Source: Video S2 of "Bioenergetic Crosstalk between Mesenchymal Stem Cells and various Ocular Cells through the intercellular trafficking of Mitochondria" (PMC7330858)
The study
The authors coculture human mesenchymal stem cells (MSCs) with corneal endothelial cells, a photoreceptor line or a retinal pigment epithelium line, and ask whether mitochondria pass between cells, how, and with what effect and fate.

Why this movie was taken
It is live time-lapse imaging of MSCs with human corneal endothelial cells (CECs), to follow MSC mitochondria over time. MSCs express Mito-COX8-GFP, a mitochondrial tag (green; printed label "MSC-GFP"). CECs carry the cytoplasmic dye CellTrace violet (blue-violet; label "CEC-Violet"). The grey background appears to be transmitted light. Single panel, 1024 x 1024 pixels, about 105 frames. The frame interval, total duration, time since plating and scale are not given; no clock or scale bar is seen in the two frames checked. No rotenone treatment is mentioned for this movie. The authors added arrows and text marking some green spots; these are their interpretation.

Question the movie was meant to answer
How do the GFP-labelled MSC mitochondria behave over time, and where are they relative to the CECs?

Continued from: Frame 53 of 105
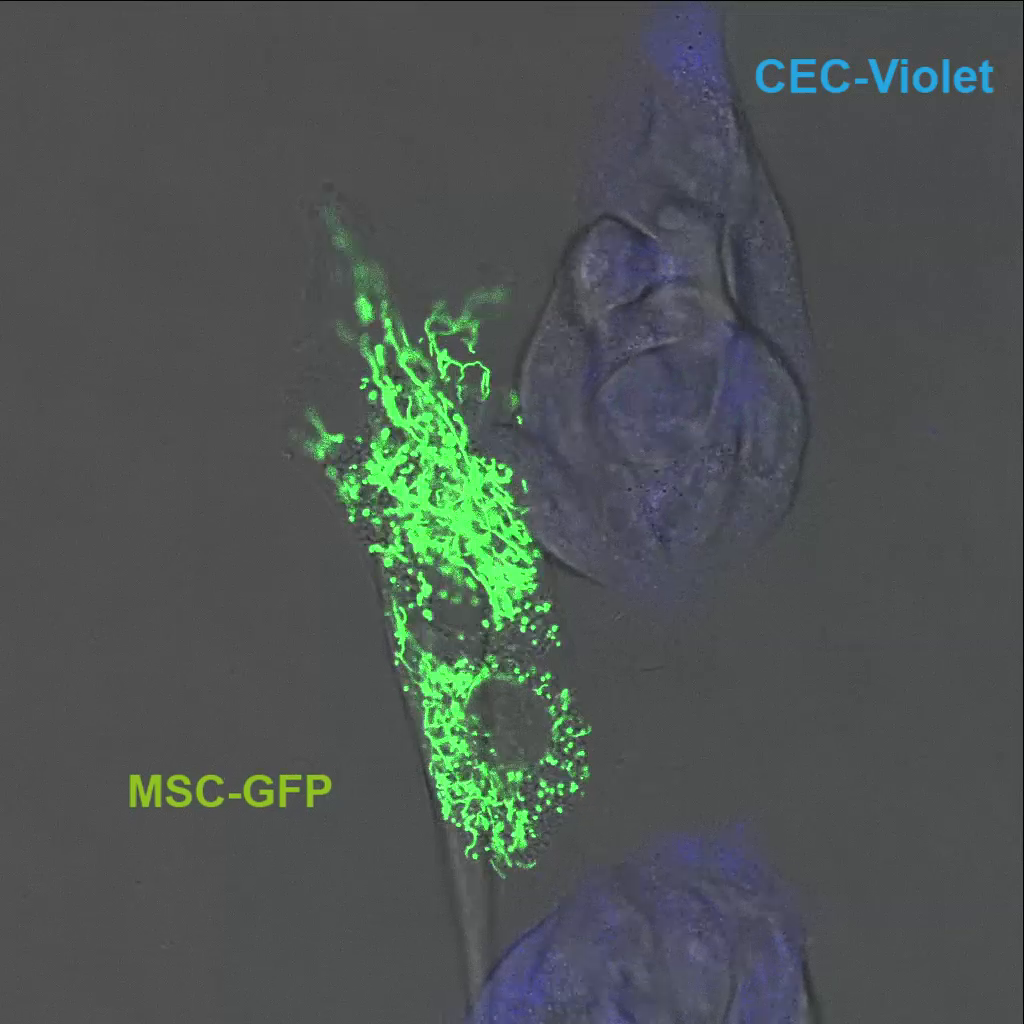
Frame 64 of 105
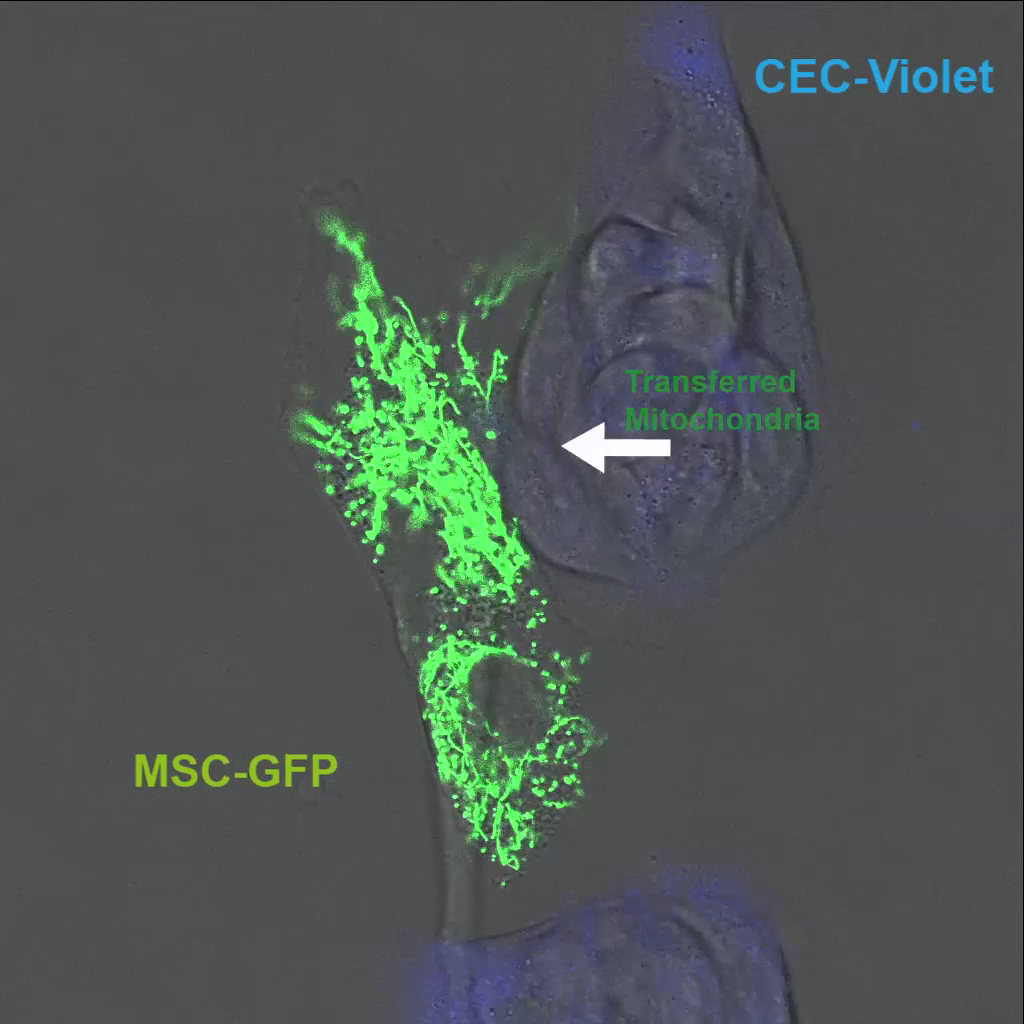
The upper CEC spreads a thin margin against, and probably under or over, the edge of the MSC, and a GFP punctum appears in it. Within the first few frames CellTrace fills the wedge between the CEC flank and the dense MSC network until it is tinted about as strongly as the CEC's own body, whereas MSC cytoplasm stays untinted. At the notch where this margin meets the flank, the last of the border tubule shows as two or three beads, then vanishes in one frame. In that same frame a hazy GFP spot appears farther into the tinted wedge, and over about three frames it sharpens into the round punctum that persists near the authors' transferred-mitochondria label. A bead passing into the CEC would fit this sequence, as would cargo already in either cell rising into focus where they overlap. No bead is seen travelling between the two places, so the crossing itself is not shown.

Meanwhile the MSC moves its mitochondria forward more than it advances its edge. The leading process holds roughly its position while mitochondria fill it, and the dense network follows, probably pulled by microtubule motors and cortical flow. The nucleus advances only slightly above the still-anchored tail. Tubules that linked the two mitochondrial groups along the flank disappear, leaving granular cytoplasm and scattered puncta between them, and the smooth oval area moves forward with the network, so a second nucleus, or a second overlapping cell, remains possible. Blurred MSC tubules also reach toward the CEC's upper flank without visible delivery.

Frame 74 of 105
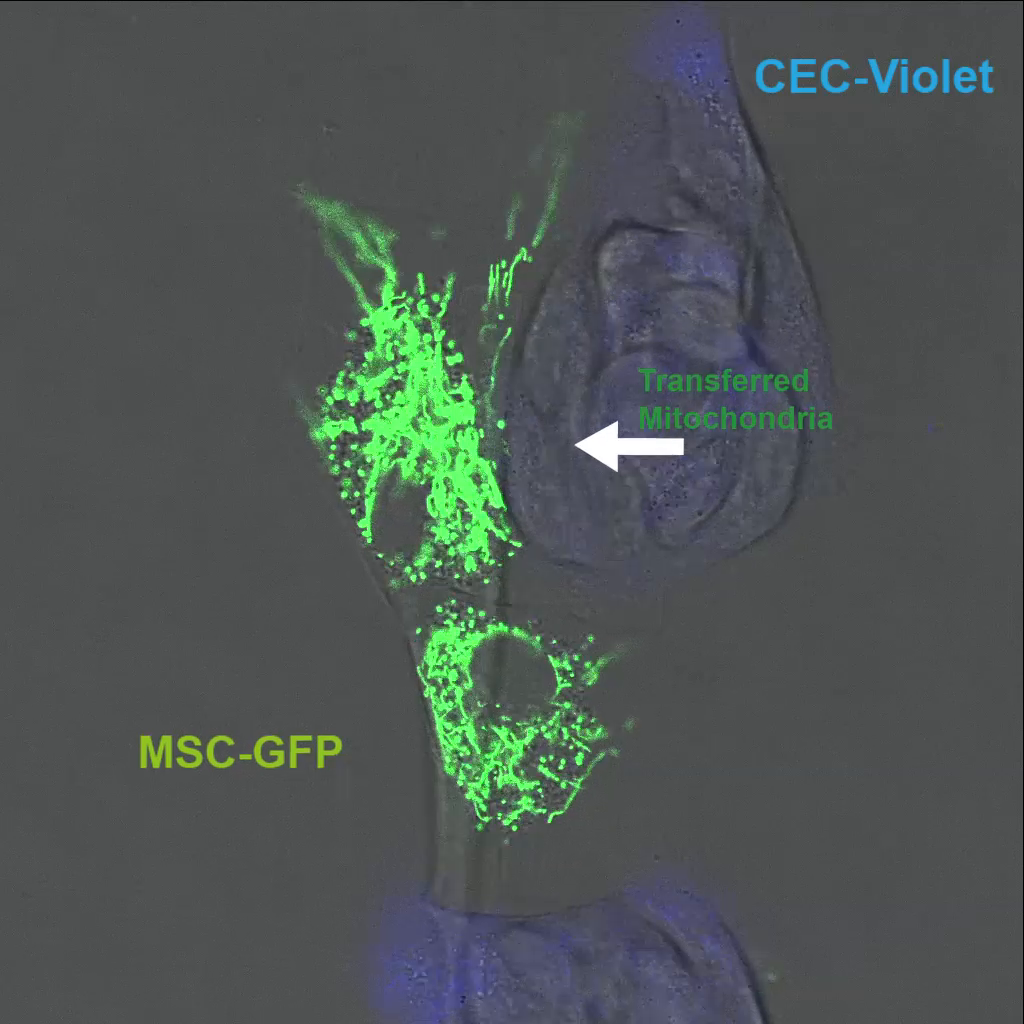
The MSC material now looks organised around two nuclei, which strengthens the two-cell reading. Mitochondria gradually frame the smooth oval area in the upper network, as they already ring the lower nucleus, and the cytoplasm between the groups loses most of its mitochondria. Two overlapping cells would fit, but a binucleate cell remains possible because no complete boundary crosses the gap. The lower mitochondria keep drawing up from the anchored tail. At the front, the dense network withdraws from the leading process, leaving faint, splayed tubules there.

Along the upper CEC's flank, the MSC's branched tubules straighten and line up into a long file extending past the cell, probably on microtubules in a thin process that follows the CEC border. Early on, a faint haze tapers from the lowest tubule toward the punctum marked as transferred but stops short of it. By the end the file's faint lower end passes on the MSC side of the punctum, with a dark gap between them. One, then two, smaller puncta appear beside the marked one soon after the interval begins, and fade toward its end. All lie in the CellTrace-tinted margin, and as this tinted wedge narrows the marked punctum shifts with it toward the CEC. This favours CEC cargo over the end of an MSC file, although overlap still leaves the owner uncertain; no entry is visible.

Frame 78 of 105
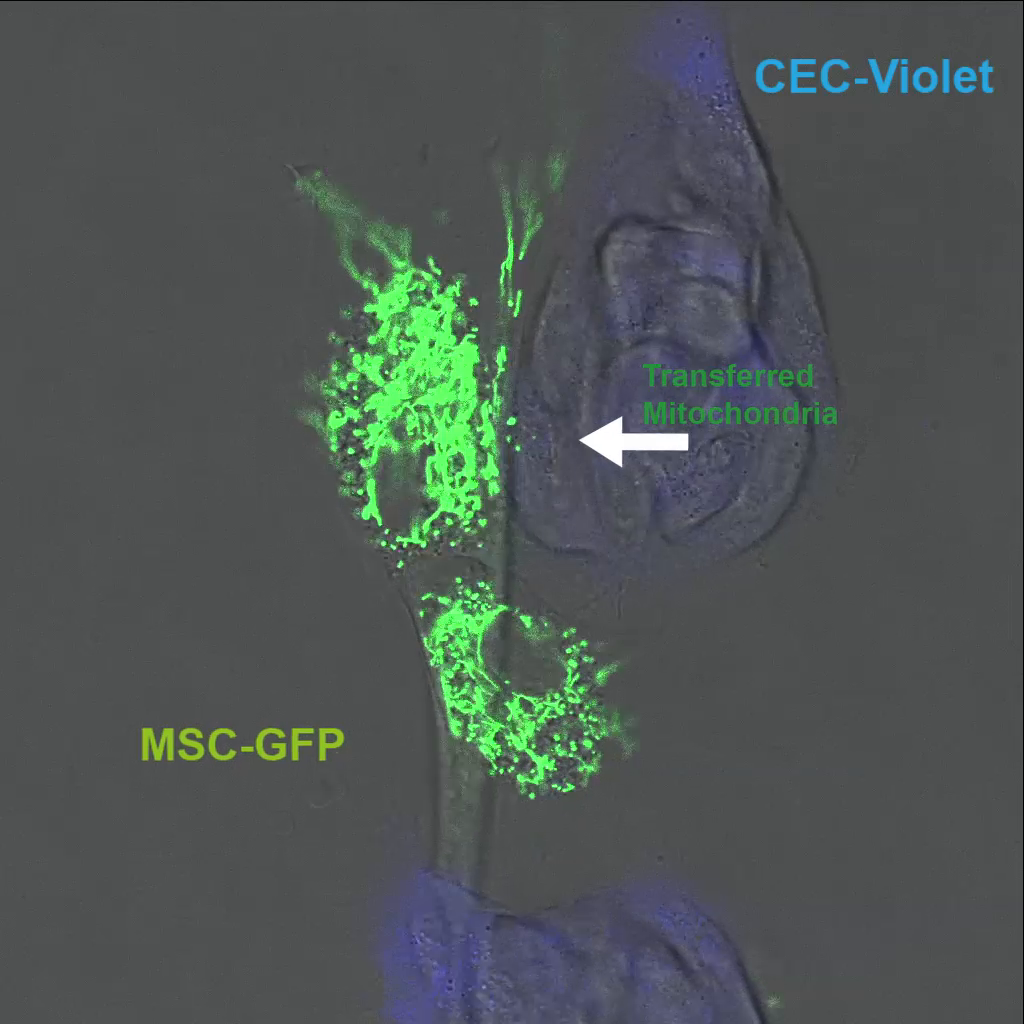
The MSC material now looks more like two overlapping cells. A curved edge caps the lower mitochondrial group, and a straight strap continues from the tail behind the lower nucleus toward the upper CEC's flank, as if one cell lies across another's process. Both mitochondrial groups shift forward and the lower one draws up into a rounder mass, probably by actomyosin contraction, while the tail stays anchored.

At the upper CEC, the mitochondrial file stays in the strap, and the punctum marked as transferred lies just beyond it, on the CEC side of a border that is now sharper. The smaller puncta beside it, which had faded, brighten again, probably as they return to focus. CEC ownership gains support because the whole group keeps to the CEC side. The puncta could still sit in a thin MSC margin or on the CEC surface, and no tubule is seen pinching off or crossing.

A punctum by the lower island's outer margin brightens and fades, probably as focus changes.

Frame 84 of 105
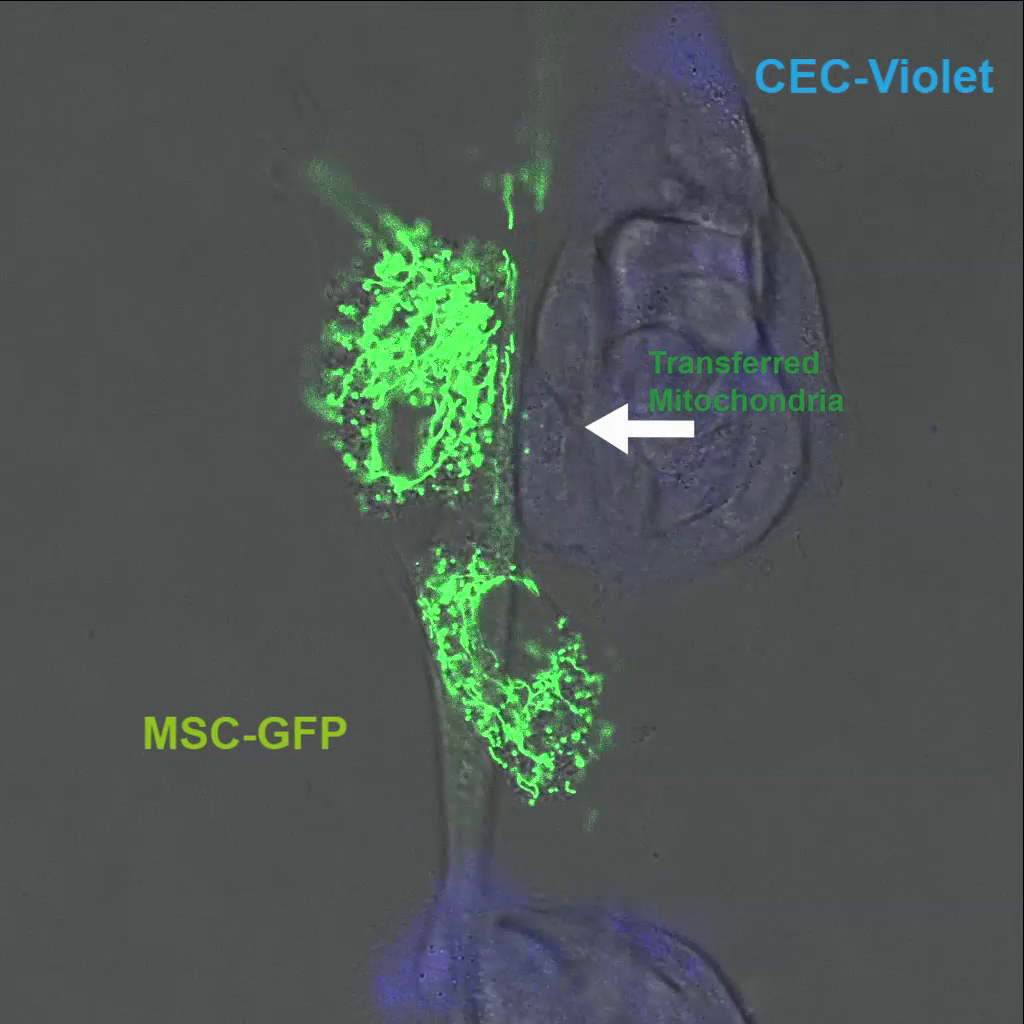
The MSC pulls its front back while its mitochondria gather around two centres. The upper network draws in from the fading leading process and closes into a ring beneath the oval area, which now looks much like the nucleus below. Dynein-driven transport toward a perinuclear microtubule centre would explain this. The curved edge between the groups becomes harder to see, so two overlapping cells and one binucleate cell both remain possible.

Beside the upper CEC, the mitochondrial file stays aligned within the strap and its tubules shift forward, while the marked puncta remain at the CEC margin and spread slightly apart. This separate movement weakens their link to the MSC file and modestly favours the CEC as owner, although a thin overlapping MSC edge or attachment to the CEC surface is not excluded. The upper punctum dims late, probably through focus change or bleaching, so degradation cannot be inferred. The puncta stay round and unnetworked, and no new crossing is visible.

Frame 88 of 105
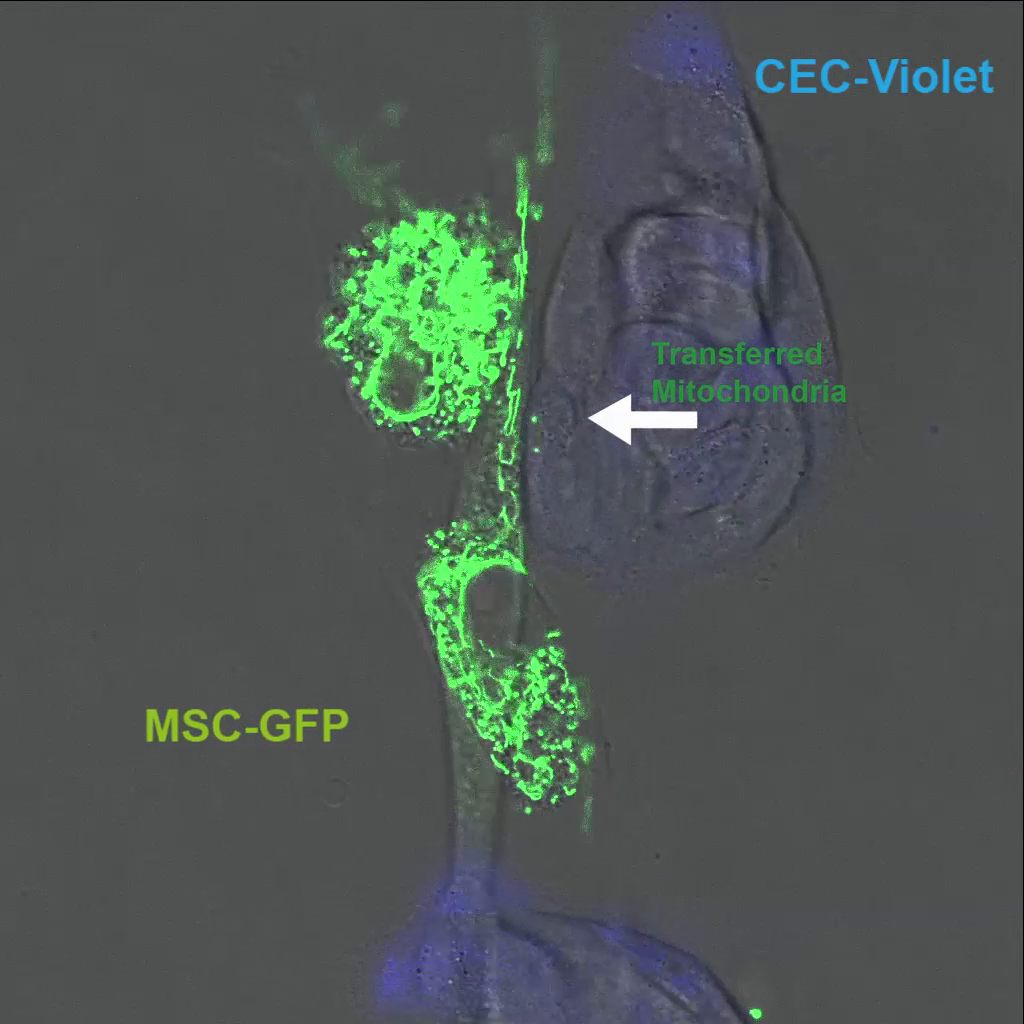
The MSC material now looks most like two overlapping cells, because the strap beside the upper CEC reads as the lower MSC's own leading process. Tubules gradually become distinct down the strap until a nearly continuous file joins the mitochondria around the lower nucleus. Microtubule transport probably fills this process, although the earlier haze there means some tubules may simply have come into focus.

The upper mitochondrial mass draws away and rounds up, fastest late in the interval, as its clear zone shrinks and its forward tubules fade. Contraction of a separate MSC, with mitochondria gathering around its nucleus, would explain this. Without a complete boundary, a binucleate cell is not fully excluded.

Both marked puncta stay round at the CEC margin and shift slightly with it. The upper one brightens again, so its dimming was probably focus loss rather than degradation. Their retention favours the CEC as owner, but surface attachment remains possible and no crossing is visible.

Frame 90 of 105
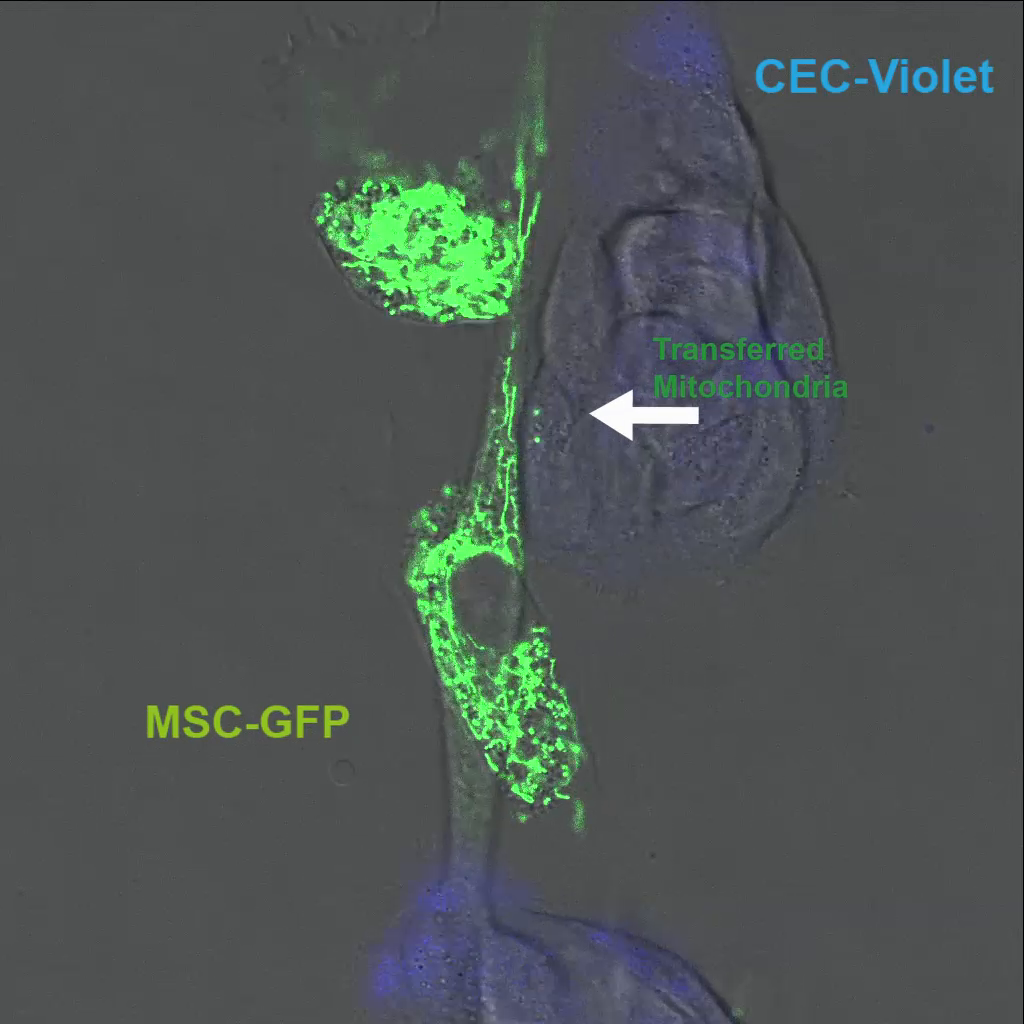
The upper MSC now releases its rear and slides forward as a separate cell, which strongly favours the two-cell reading over a binucleate cell. Its trailing edge jumps forward early in the interval and then barely moves, leaving a smooth, curved rear, while the strap from the lower MSC stays in place and intact. Sudden adhesion release under actomyosin tension would explain this. The mitochondria are pressed into a dense mass that hides the clear zone, probably because the nucleus is covered or out of focus. A scalloped membrane edge is visible well ahead, so the cell still appears polarised; rear retraction now fits better than the general rounding I suggested.

The lower MSC keeps its mitochondria in long axial files, which fork beyond the upper cell's rear, probably along microtubules. Beside it, the two marked puncta stay at the CEC margin, round and separate, despite this abrupt movement. They are therefore unlikely to belong to the upper MSC, but entry into the CEC remains unseen.

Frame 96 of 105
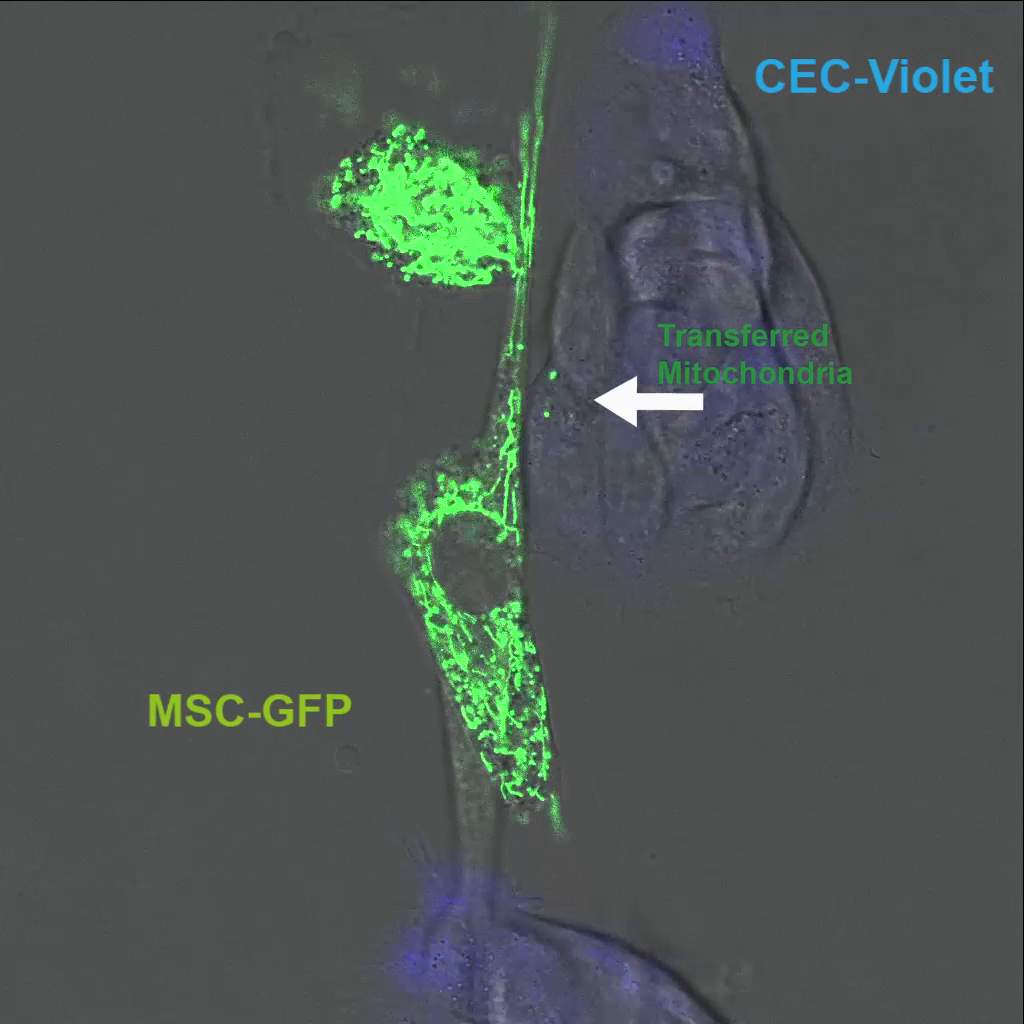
The lower MSC now stretches along its axis. Its nucleus moves forward while its rearmost mitochondria stay near the anchored tail, and the body behind the nucleus narrows. Mitochondria that were mostly rounded there become more tubular and axially aligned, probably because microtubules line up as the cell elongates, although some fusion or a focus change could contribute. In the strap, parallel tubules extend past the upper MSC, which keeps advancing gradually. One isolated punctum runs along the strap but stays inside it.

Beside the strap, both marked puncta shift forward and slightly inward from the CEC margin and move farther apart, by more than the CEC itself shifts. The upper one fades briefly and returns, again fitting focus loss. Independent movement within the CEC outline strengthens the case for internal cargo, but surface drift is possible. They remain round and unnetworked, so mitochondria and endolysosomal contents cannot be told apart, and no new crossing is visible.

The lower CEC island shows fine hairs where it meets the tail, probably retraction fibres as its edge pulls back.

